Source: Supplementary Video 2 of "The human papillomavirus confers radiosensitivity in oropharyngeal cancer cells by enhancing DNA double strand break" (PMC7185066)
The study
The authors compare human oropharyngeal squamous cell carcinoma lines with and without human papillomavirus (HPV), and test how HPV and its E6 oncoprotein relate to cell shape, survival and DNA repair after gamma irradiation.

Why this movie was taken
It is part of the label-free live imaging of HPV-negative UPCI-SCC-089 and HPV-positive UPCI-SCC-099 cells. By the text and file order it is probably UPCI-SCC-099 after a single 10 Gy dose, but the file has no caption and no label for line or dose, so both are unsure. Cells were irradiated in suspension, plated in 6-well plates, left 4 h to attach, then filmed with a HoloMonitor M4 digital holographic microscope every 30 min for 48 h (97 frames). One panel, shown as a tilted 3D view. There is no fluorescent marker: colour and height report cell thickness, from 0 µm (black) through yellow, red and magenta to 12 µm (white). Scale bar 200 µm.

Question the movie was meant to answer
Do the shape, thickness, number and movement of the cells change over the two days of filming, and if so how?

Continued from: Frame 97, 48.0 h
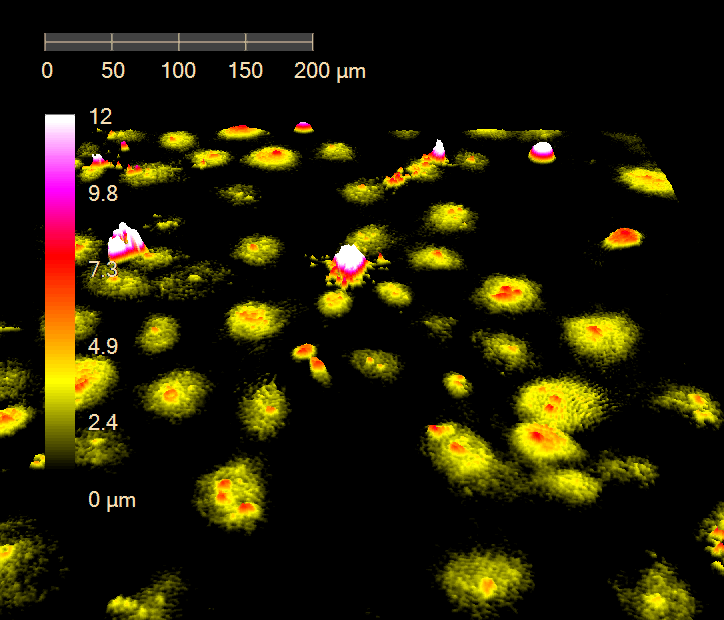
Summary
These carcinoma cells grip the substrate through adhesions, spread by actin-driven protrusion, and round up when cortical tension rises and adhesions are released. At 0 h most were domes about 5–7 µm thick; by 12 h many had flattened to 3–5 µm, and by 48 h many covered broader areas with thin margins of 2–3 µm. From 12.5 h, some rounded to the 12 µm ceiling and stayed there. No division was resolved until 22 h. At least seven cells then divided: at about 22, 26, 32, 34.5, 38.5, 47 and 48 h. The daughters of the first two flattened briefly, contracted again within about 1.5 h and never respread. The 32 h pair became one broad cell by 33.5 h and stayed so. The 34.5 and 38.5 h pairs separated, and one daughter from 34.5 h divided again at 48 h. Meanwhile one central-pair cell collapsed at 31–31.5 h, near-right-edge cells broke up, and a large central cell was ringed by fragments at 48 h. So crawling, division and probable death ran side by side. E6 activity, DNA damage and checkpoint state were not visible.

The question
The movie answers this partly. Shape and thickness clearly change: the typical cell top falls from about 6 to 4.5 µm, and total covered area more than doubles by 42 h with little change in number, so most cells flatten and broaden beside a tall minority. This could reflect spreading, growth or both. Movement persists throughout; most cells shuffle locally and change neighbours, while a few glide or extend tails. Number stays near 45–50 for most of the film and is roughly 60 bodies at 48 h, with divisions offset by losses; overlap, edge crossing and fragments make this approximate. The long wait before the first division fits the sustained G2 arrest known in other irradiated HPV-positive head and neck lines (PMC8329549), but replating could also delay it. The study's other film, a denser culture, loses most flat cells between about 19 and 21 h and ends with tall, compact bodies. It too carries no line or dose label and uses a different thickness scale, so neither film is a control for the other, and these changes cannot be attributed to HPV or radiation.

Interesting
Daughters meet three fates: both contract and probably die, both become one cell, or both spread and may divide again. The sequences are fairly certain; their cause is not. Broken or bridged chromosomes after a damaged mitosis could explain the first two. Live histone and membrane reporters with a caspase dye, across doses, would test this. The left-cluster cell that rounded first never cleaved, so for it mitotic arrest remains a weaker alternative to death.

The large near-left cell shows three or four thick peaks that shift, approach and separate (39.5–48 h). Nucleoli are the likeliest cause, since they appear as sharp peaks in such maps of HeLa cells (PMC11169520). Whether they sit in one enlarged nucleus or several is unknown; DNA, lamin and nucleolar staining after tracking would decide.

The lower cell of the doublet carries a hole from about 11 h, keeps it while the two bodies merge from about 20 h, and closes it by 36 h after they draw apart. A vacuole or cytoplasmic loop in that one cell is therefore more likely than a gap, fusion or engulfment. Confocal imaging with a membrane label and a fluid-phase dye would test this.

